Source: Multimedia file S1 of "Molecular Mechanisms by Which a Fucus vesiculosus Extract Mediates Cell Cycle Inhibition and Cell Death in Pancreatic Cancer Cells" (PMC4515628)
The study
The authors test Fv1, an HPLC-fractionated hydrophilic extract of the Baltic seaweed Fucus vesiculosus, on human pancreatic cancer lines and non-malignant cells in culture, and study how it acts on them.

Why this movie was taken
It is the control for a companion movie of cells given Fv1. The cells here should have had no Fv1; whether solvent (DMSO) was added is not stated. They are probably HPDE, an E6/E7-HPV16-immortalized human pancreatic ductal epithelial line used for the matching figure, but the movie's caption does not name the line. Single panel, greyscale transmitted-light images without any fluorescent marker, from a JuLI Br Live Cell Analyzer. For the matching figure, pictures were taken every 15 min for 24 h; the file has about 481 distinct frames, so this movie's interval and length are uncertain. No clock or scale bar is visible in the frames supplied.

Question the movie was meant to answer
How do the shape, division, survival and number of cells without the extract change over time?

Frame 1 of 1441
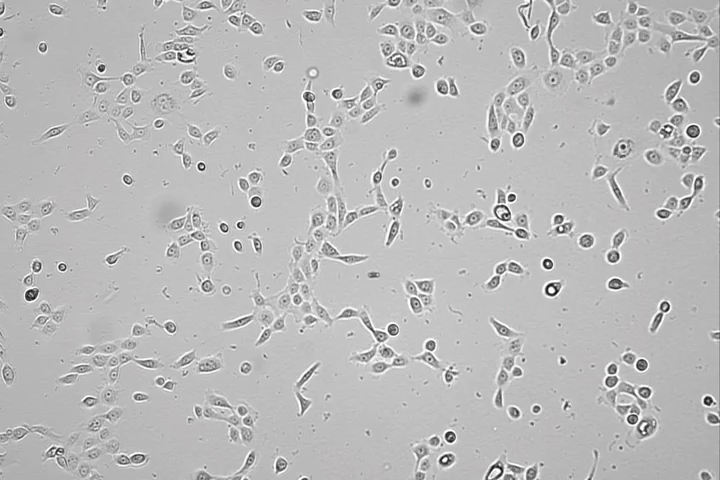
These are probably HPDE cells, duct-lining pancreatic epithelium immortalized with HPV16 E6 and E7. In other work these proteins disable p53 and Rb, loosening the G1 checkpoint, so the cells keep dividing while they have nutrients, growth factors and an adhesive surface. Normally such cells grip the dish through integrins, spread by actin-driven protrusion and join neighbours through cadherin junctions into islands that merge toward a sheet. Without Fv1, the movie sets the baseline rate of division, movement and death against which the extract is judged.

At the start the culture is sparse and well below confluence, leaving the cells ample room to migrate and proliferate. Most are attached, in small clusters and branching chains that suggest cell–cell adhesion, while isolated spindle-shaped cells look polarized, as migrating cells often are. Flat cells show a nucleus with dark nucleoli, as expected in interphase. Scattered round, refractile cells have little spread contact; they could be in mitosis, incompletely attached or dying, and one frame cannot separate these. A few cells hold a large clear vacuole that pushes the cytoplasm aside, and some are unusually large and flat, possibly polyploid or senescent. Small particles between cells are probably debris, so some background death may precede filming.

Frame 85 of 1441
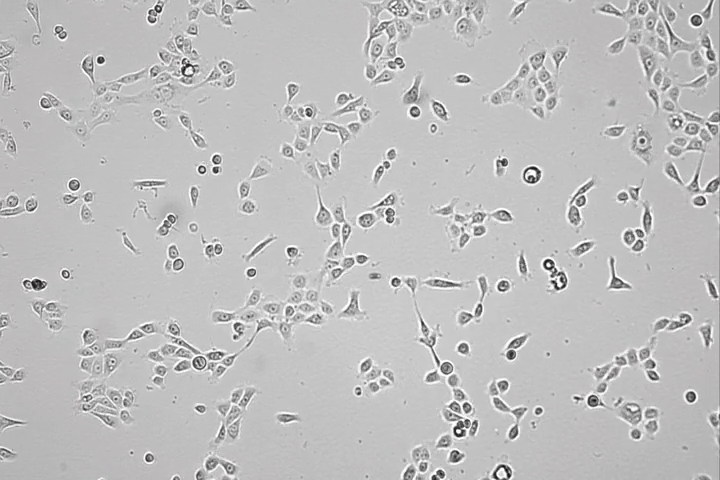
The culture is in an active migratory phase and is already dividing: cells crawl, join and part within clusters that keep remodelling. Small islands shift and change partners, and a chain at the lower right briefly closes into a ring around bare surface, with a large vacuolated cell as one of its links, then opens. Such loose, reversible contacts suggest junctions still immature at this density, with actin protrusion in front and actomyosin retraction behind. One cell now trails a long thin process, probably a rear or contact slow to release.

Division can be followed directly. In the upper-left cluster a cell rounds up, shows a dark central bar, probably its metaphase plate, and splits four to five pictures after rounding; its daughters flatten before mid-interval. Two more round cells nearby split just before this frame. Roundness did not always mean mitosis or death, since one rounded cell flattened into a triangular, spread cell. Against this, a cell in a chain turned dark and granular and shrank, probably dying, so some death occurs without extract. One bright vacuolated cell and its round neighbours barely move, while another drifts some distance. Any net growth is still too small to judge by eye.

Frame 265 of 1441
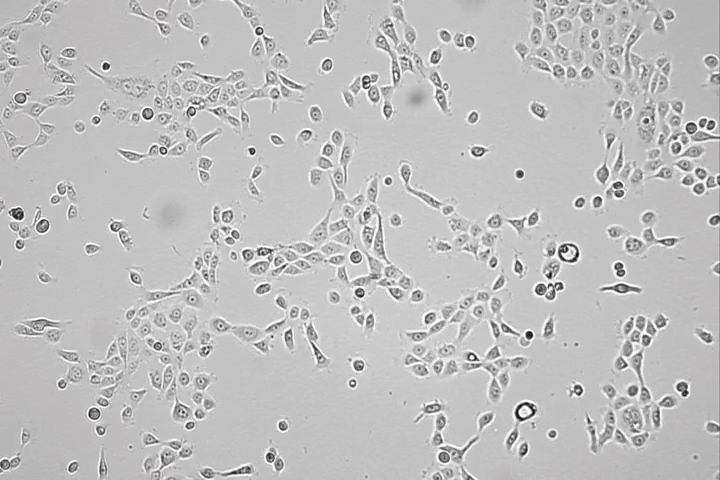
The population is now growing as well as migrating: the field looks moderately more crowded, and divisions complete in view. At the upper left, a spread cell pulls in and rounds up early in the interval, splits four to five pictures later, and its two daughters spread again soon after, so mitotic cells let go of the dish and regrip it quickly. Pairs of small round cells keep appearing elsewhere. Cells crossing the field's edge could still add to the count.

Islands still assemble and loosen. A compact central group later opens into branching chains, while a cobblestone-like patch forms quickly at the upper right, probably from cells gathering there and entering from outside. Cadherin contacts thus seem to form readily but yield to the pull of crawling cells, so this is not yet a stable sheet.

The very large flat cell at the upper right hardly travels while small neighbours reorganize around it, consistent with, but not proof of, senescence or polyploidy. Several vacuolated cells shift position, often touching spread cells that may drag or push them. Two keep their large vacuoles without bursting, so vacuolation here does not mean prompt lysis.

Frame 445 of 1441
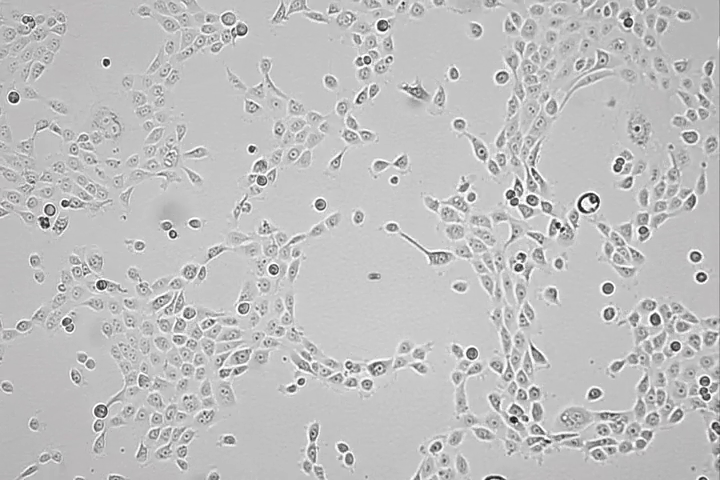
The islands are now linking into multicellular bands and patches, but the links still break under the pull of migrating cells. Left and right groups first meet across the centre, then the bridge parts midway through the interval and both sides withdraw, leaving a broad empty space edged by elongated cells. One cell at its rim is drawn into a long process, suggesting tension. Probably the cells crawl apart faster than their cadherin contacts can strengthen; actomyosin contraction may add to the pull. Few detached cells are left in the gap, so death alone does not explain it.

Crowding rises further. Cell pairs and a tight group of four fit continued division, but the dense patch at the lower right also gains cells from beyond the edge.

The large flat cell at the upper right barely moves as its neighbours leave, whereas the lower-right giant shifts among its neighbours, so large size does not always mean immobility. One vacuolated cell stays intact; the other reaches the lower edge without visible lysis.

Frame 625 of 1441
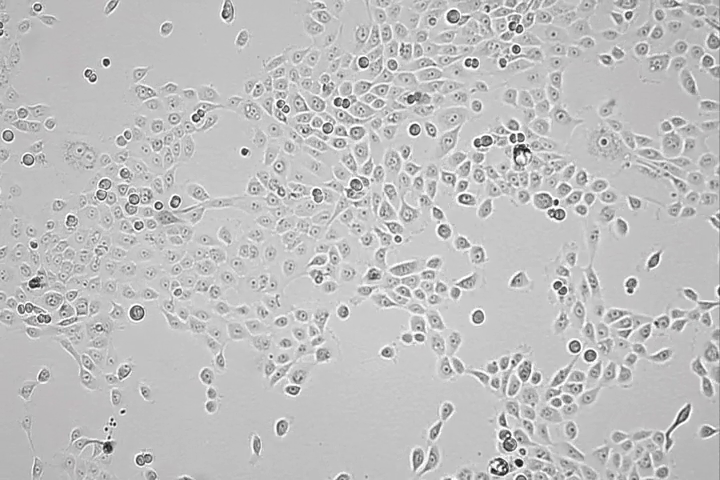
The islands have now joined into one broad, nearly continuous epithelial patch from the left edge to the upper right, partly covering the gap that the last note saw open. Closure is not smooth: a thin lower chain bridges the gap early and breaks, and another on the right stretches and parts. The lasting join starts about two-fifths of the way through as a contact only a few cells wide, holds, and then widens as dense groups from the left and upper right advance on a broad front. A narrow bridge is therefore not bound to fail. Probably more neighbours reached this one in time to share the load through their cadherin junctions.

Cell pairs within the patch fit continued division, but the left and lower fields thin out as it forms, so migration accounts for part of the crowding.

At the lower left, a cell darkens, becomes spiky, then shrinks beside small fragments, suggesting apoptosis without extract. Both vacuolated cells lose their single clear vacuole and become mottled, so their earlier stability was temporary; they may be degenerating, though lysis is not evident.

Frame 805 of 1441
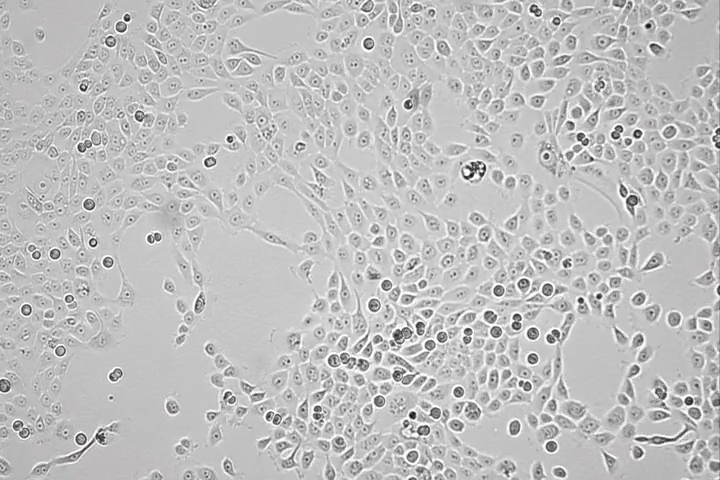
The epithelium is now redistributing as cohesive groups, so one gap heals while another opens. The central patch and the dense lower-right group advance on each other, join about a third of the way through, and pack into a cobblestone zone. Much of the right-hand sheet, with the upper-right giant and the upper vacuolated cell in it, also flows toward the left by about a tenth of the field's width while the lower-left cells stay put, so this is collective movement of cells, fed from the right edge, not a shift of the dish. On the other side, cells at the patch's trailing edge stretch into a thin bridge toward the left-hand group; it parts and leaves a wide gap, though the two groups stay linked higher up. Narrow links thus often fail under tension, although the broad link above probably spreads the actomyosin pull over more cadherin junctions.

Division continues in view: inside the patch, round cells lying in a row split within a few pictures and flatten. Round cells, many paired, become more frequent in the packed zone late on, so part of the crowding there is probably new daughters; some may be loosely attached or dying.

The lower vacuolated cell regains a large clear vacuole before its outline is lost among neighbours, so mottling is not one-way degeneration; the other stays mottled and intact.

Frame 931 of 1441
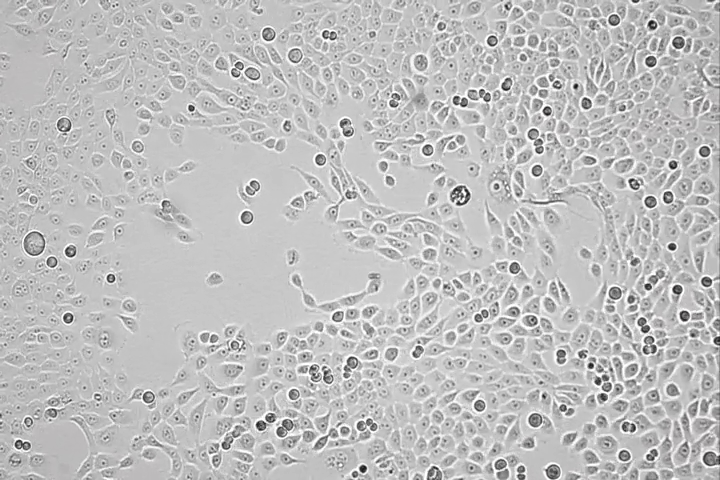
The epithelium is sealing on one flank while tearing nearer its middle. The dense lower-right group and cells from the right edge converge across two gaps; the upper closes first, the lower a little later, leaving a packed cobblestone zone. The lower group also spreads leftward and meets the left-hand group late on, so the wide central gap is now rimmed by cells above and below. Crowding probably limits spreading there, while crawling at the free edges still drives closure.

The earlier idea that broad contacts hold needs qualifying: the central patch was wide, yet a new opening appears within it early and grows, leaving its cells in strands. Pull from both flanks is the likely cause.

Small round, partly fragmented bodies gather in the newly packed zone, perhaps dying cells extruded from it, alongside smooth pairs that fit division. One very large cell has rounded up at the left, perhaps a polyploid cell in mitosis, or one detaching. The mottled vacuolated cell remains intact.

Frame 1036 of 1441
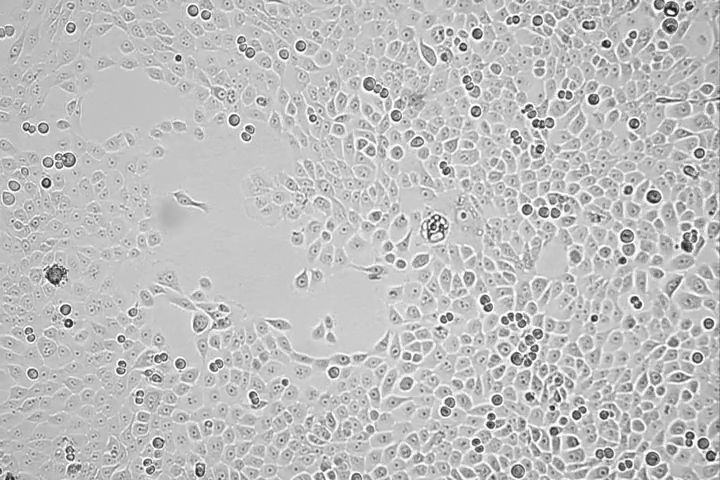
The epithelium is now packing tightly while its remaining gap shifts shape. The torn strands contract into the dense right-hand sheet, the lower-left hole fills, and an opening at the right edge forms and reseals, but the central gap extends toward the upper left. Cells along its lower rim stretch into a smooth concave arc, suggesting shared actomyosin tension. Round cells isolated in the gap flatten into a small patch that joins the sheet, so they were alive, perhaps recent daughters.

Division is frequent in the packed zone: a row of larger round cells gives way to pairs and then a cluster of about ten smaller ones. One cell there rounds up mid-interval, shows a dark central bar, probably its metaphase plate, and stays undivided to the end, about three times longer than a usual rounding here, so its mitosis is delayed. The fragmented bodies nearby never respread and become less distinct, as expected of dying cells.

The rounded giant at the left flattens again without dividing, spreads broadly, then abruptly breaks up at its margin and becomes a dark, blebbed mass, probably dying; slippage out of a failed mitosis is possible. The mottled cell swells with several clear vacuoles yet has not visibly lysed.

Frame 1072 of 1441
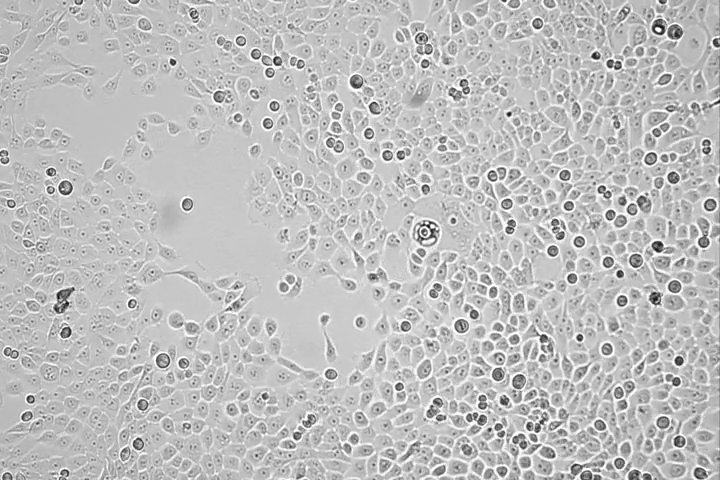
The population is dividing as fast as it packs. In the packed zone, one spread cell pulls in, rounds up, shows a dark central bar, probably its metaphase plate, and becomes a tight pair four to five pictures after rounding, the same pace as in the sparse early culture, so crowding has not slowed a typical mitosis. Most of the earlier cluster of about ten small cells respreads into the sheet, as live daughters should. Single round cells become common on the right, so many may be in mitosis, though some could be loosely attached; the one already delayed with a metaphase-like bar is still undivided. The isolated spindle cell in the gap also rounds up, which could be the same step.

Rounding can also precede death: a neighbour in the packed zone rounds, then turns dark and spiky, fitting apoptosis, perhaps from a failed mitosis. The blebbed giant at the left collapses into irregular clumps, confirming its death.

The gap persists and extends at the upper left, while its lower arc becomes irregular. The arc did not draw closed, weakening the idea of a sustained actomyosin cable there. The vacuolated cell remains intact.

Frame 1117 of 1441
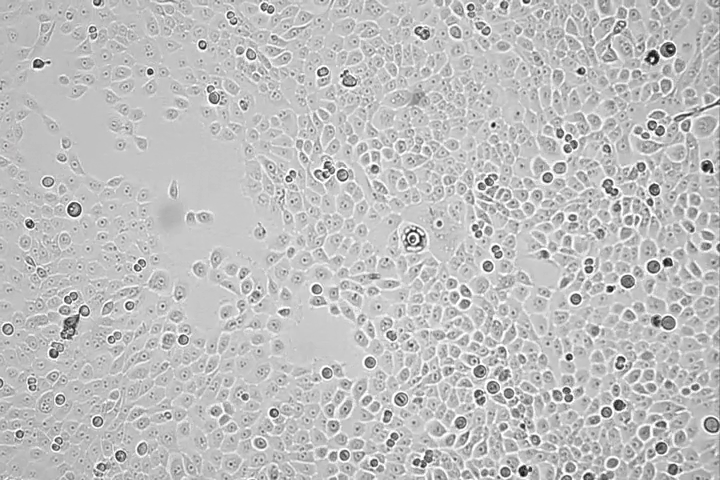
The culture is now dividing efficiently, and several round cells complete mitosis in view. The lone round cell in the gap splits into two daughters that elongate and respread, confirming that its rounding was mitotic and that division needs no neighbour contact. In the packed right-hand zone, one round cell shows a dark central bar, probably its metaphase plate, then becomes a pair that flattens into the sheet; others nearby also go from single to paired.

Division is not uniform: a larger round cell there stays round and undivided throughout, suggesting delayed mitosis or poor attachment. The dark, spiky neighbour shrinks without respreading, as a dying cell would, and a spindle cell at the upper left darkens and contracts, probably another death.

Cells from the lower-left group meet the right-hand sheet across the central gap, isolating its lower pocket. The upper gap stays open, and a small hole on the right widens, so cell gain has not stopped local pulling.

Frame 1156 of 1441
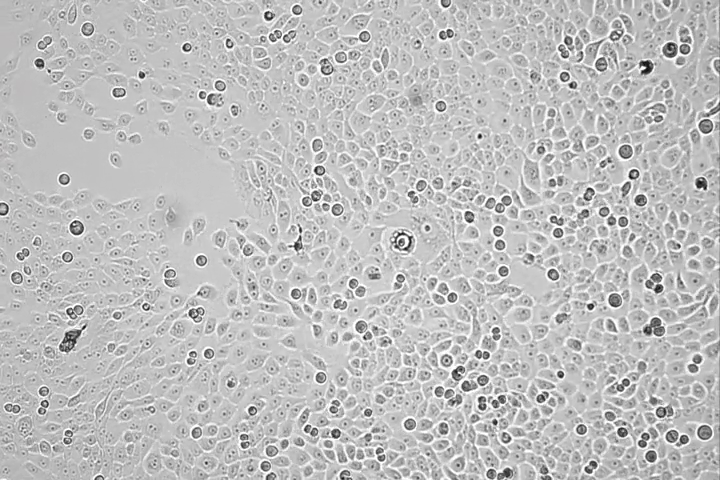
The epithelium is now closing its central tear while division continues in both packed and sparse areas. Cells from both flanks stretch across the isolated lower pocket and fill it by about two-thirds of the way through, mainly by crawling and spreading. The upper gap remains open, and the small right-hand hole persists.

In the right-hand sheet, a spread cell rounds up, stays round for a while, then becomes a pair, so another division can be followed through. Two larger round cells beside dark dying bodies part ways. One splits into a pair that starts to flatten. The other, round for the whole interval until then, pinches into three lobes that do not separate and by the end are drawing back together, suggesting a multipolar division whose cleavage is failing. Such failure would leave a cell with extra genomes, one plausible source of the unusually large cells here. Another large round cell further right stays undivided throughout. More round cells and pairs also appear around the upper gap, so mitosis is not confined to crowded regions.

Death takes another route too: near the gap's right rim, a flat, spread cell collapses within a couple of pictures into a dark, spiky body without rounding first, and does not respread. The vacuolated cell remains intact.

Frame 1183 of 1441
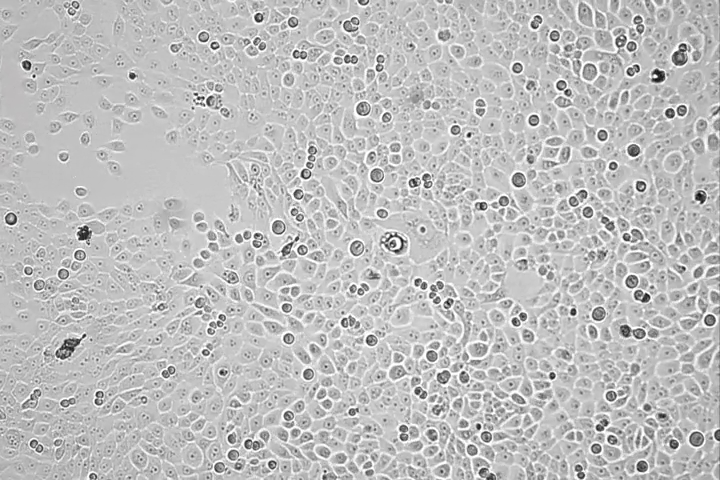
The epithelium is in steady turnover: cells keep entering and finishing mitosis, while others fail or die. Beside the small right-hand hole, a spread cell pulls in, rounds up, holds that shape for much of the interval and then becomes a pair. A round neighbour on the hole's rim splits early and its daughters begin to flatten. Of the two slow cells noted earlier, the pair respreads, so slow mitosis can still yield attached daughters, but the three-lobed one fuses back into a single two-lobed body. Its cleavage has regressed, which would leave one cell with the chromosomes meant for several. New large round cells around the vacuolated cell suggest further mitotic entry; one on the right stays single throughout, far longer than a usual mitosis.

Below the upper gap, a large round cell abruptly becomes ragged, then condenses into a dark, spiky mass. It had been round for about 40 pictures, so this fits apoptosis after long arrest, though it showed no clear metaphase bar and may never have been in mitosis.

Cells fill the gap's lower arm by crowding and spreading, yet its upper part and the right-hand hole stay open, so proliferation alone does not guarantee closure. The vacuolated cell remains intact.

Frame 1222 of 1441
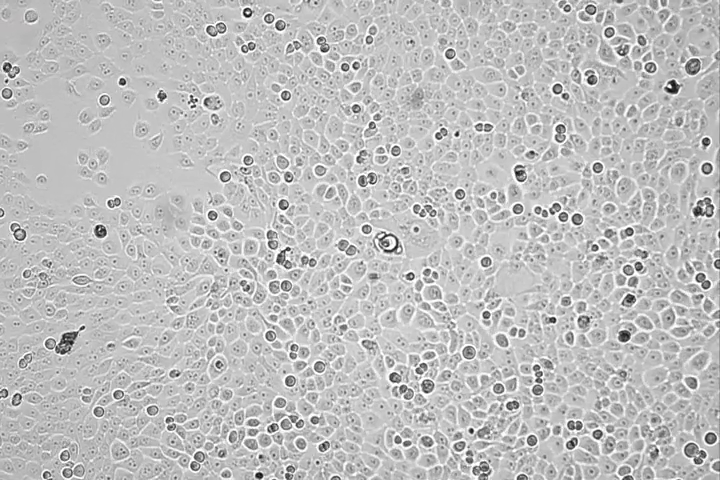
The epithelium is still turning over: in the right-hand sheet one cell rounds up and splits well within the interval, and a nearby round cell divides and its daughters quickly flatten. A larger round cell, already rounded at the start, shows a dark central bar, probably its metaphase plate, and splits about midway. Its two daughters stay smooth and round, and right at the end one slides over the other, so their dark, overlapping outline is not evidence of death. Round cells near the vacuolated cell also give way to pairs.

Mitosis fails elsewhere. The large cell on the right, round for about 65 pictures since it first showed a metaphase-like bar, abruptly becomes ragged and mottled without dividing, suggesting death or slippage after prolonged arrest. The cell whose three-lobed cleavage regressed rounds into one large body again.

Cells fill the upper gap's right-hand tip by advancing from its rim, while small islands persist inside it. Cells thin out toward the upper left, so the opening shifts as well as narrows. The small right-hand hole loses its sharp rim, probably as thin lamellipodia spread across, but a smooth area remains and closure is uncertain.

The ragged dying cell below the gap compacts without respreading. The vacuolated cell again shows one dominant vacuole and remains intact.

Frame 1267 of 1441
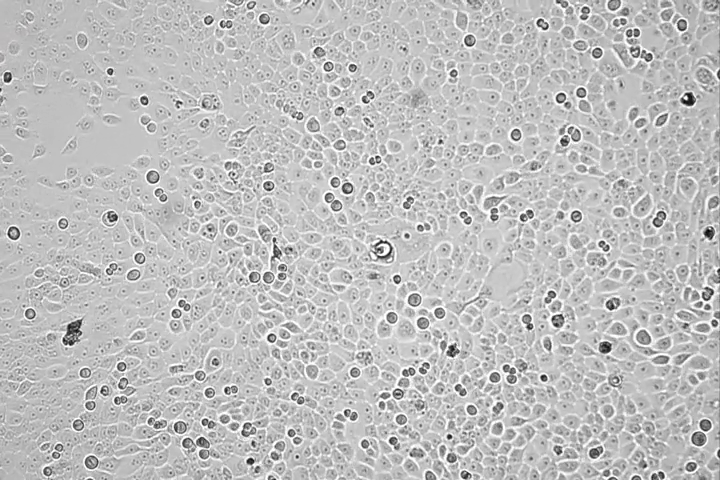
The epithelium keeps renewing by mitosis, and the contrast between successful and failed divisions is now clearer. In the right-hand sheet, a spread cell rounds up, shows a dark central bar, probably its metaphase plate, and becomes a pair. Another rounds and splits by mid-interval, and its daughters flatten back into the sheet, restoring adhesion soon after cytokinesis. The large cell that split in the last interval also succeeds: its overlapping daughters slide apart and spread side by side. By contrast, a large round cell below the small hole stays undivided for about half the interval, then abruptly turns dark and spiky, fitting death after arrested mitosis. The cell whose cleavage regressed loses its round edge and becomes a low, granular patch, so it may be dying or slowly respreading. The long-arrested cell on the right stays mottled but rounds up again. A dark body near the right edge stays compact without respreading and is probably dead.

Cells narrow the upper gap from its right and upper rims, while its four-cell island breaks up into elongated, probably crawling cells. The right-hand hole, which seemed to be closing, regains a sharp oval rim, and a cell beside it trails a long process. Local tension may be reopening it. The vacuolated cell remains intact.

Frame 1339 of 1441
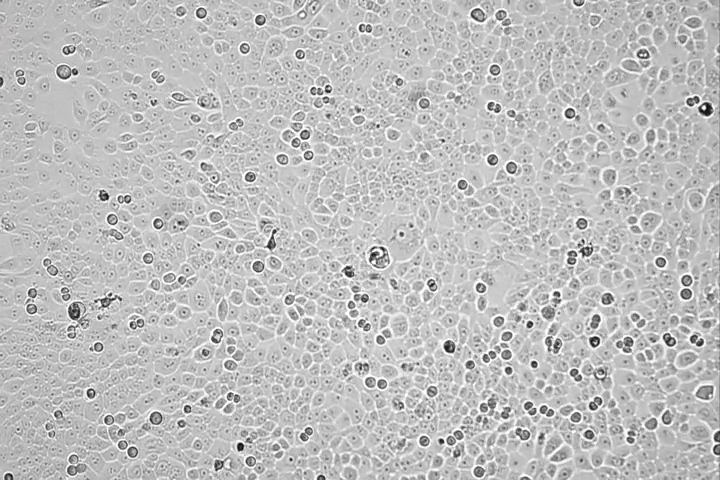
The epithelium is now close to sealing its openings while division and death continue. At the upper left, cells crawl in from the rim, and most of the large gap fills with broad, flat cells, leaving a small clear area. They spread more thinly than the packed right-hand cells, so migration and flattening probably do more of the filling than local division. The right-hand hole keeps its rim for roughly the first half, then narrows and its rim fades, so the reopening suggested earlier was short-lived.

Mitotic timing remains uneven. At the lower right, a large round cell divides into two large daughters, suggesting high DNA content, perhaps polyploidy. Late on, a very large, flat cell with several nucleoli at the upper left pulls in and rounds up, so giant cells here can still enter mitosis and are not all senescent. Below the small hole, neighbours divide quickly beside the cell that has been round, on and off, since long before the sheet closed; it stays undivided and turns mottled again, probably failing in mitosis. Nearby, ragged fragments appear next to a fresh pair, probably a cell that died after dividing. The dark, spiky cell compacts without respreading, strengthening the reading of death. The vacuolated cell remains intact.

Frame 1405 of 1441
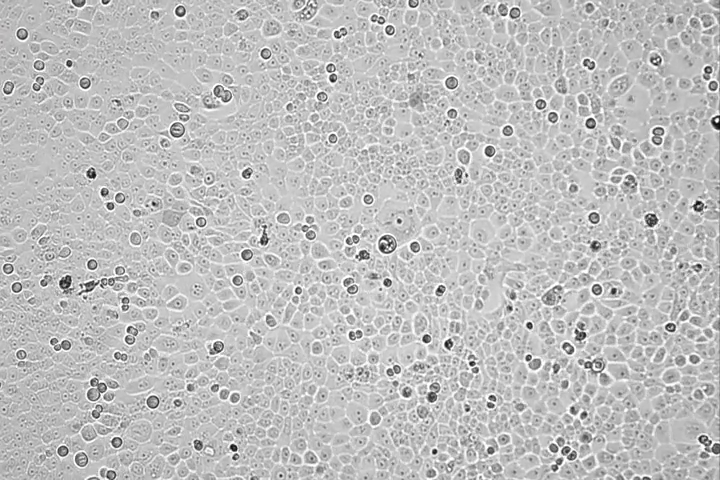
The epithelium is now nearly confluent and still dividing, with no sign yet of contact inhibition stopping the cycle, as expected if E6/E7 loosen that control. In the packed lower-right zone many round cells and pairs give way to flat polygons, so most daughters there probably re-adhere. Below the small hole, neighbouring round cells split and then flatten into the sheet.

Mitosis is also evident in the thinner upper-left sheet: the very large cell that had rounded there becomes a pair after about a dozen pictures, two to three times the usual rounding time, and its daughters spread, while another round cell shows a dark central bar, probably its metaphase plate. Local division thus now adds cells where crawling and flattening had done most of the filling. The right-hand hole's loss of rim was not final closure, since a narrow, smooth, rimmed area remains.

The mottled, long-arrested cell shrinks to a dark, ragged body by mid-interval, but a large, granular, vacuolated flat cell then occupies its place. It may have respread after slipping out of mitosis, or a neighbour may have engulfed its remains, so its death is not proven. Toward the right edge, another long-rounded cell abruptly turns dark and spiky and is more clearly dying. The vacuolated cell rounds more sharply but remains intact.

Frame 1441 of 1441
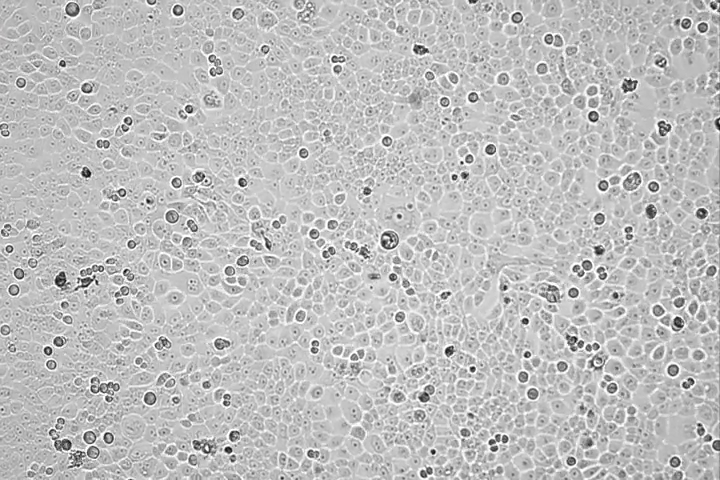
The epithelium ends the movie nearly confluent and still cycling, so crowding has not visibly stopped division. At the upper left, the round cell with the dark bar splits into a pair, supporting the metaphase-plate reading. In the thinner left-hand sheet, a very large flat cell with several nucleoli rounds up early and, near the end, cleaves into three lobes, not two. This suggests a multipolar mitosis, as expected of a polyploid cell with extra spindle poles. A broad polygonal neighbour draws in and rounds late, probably entering mitosis, and a large round cell in a nearby cluster gives way to several small ones. Another large round cell stays undivided throughout, so mitotic timing remains uneven.

Death also continues without extract: dark, spiky masses appear at the upper centre and upper right, the latter from a large flat cell that collapses without rounding first, and a round group at the lower left becomes partly ragged, all fitting apoptosis. The vacuolated cell remains intact, and the right-hand hole persists as a narrow, clear area rimmed by stretched cells.

Overall, this control combines migration, division and re-adhesion to fill the dish, with a background of failed division and death that any Fv1 effect must exceed.

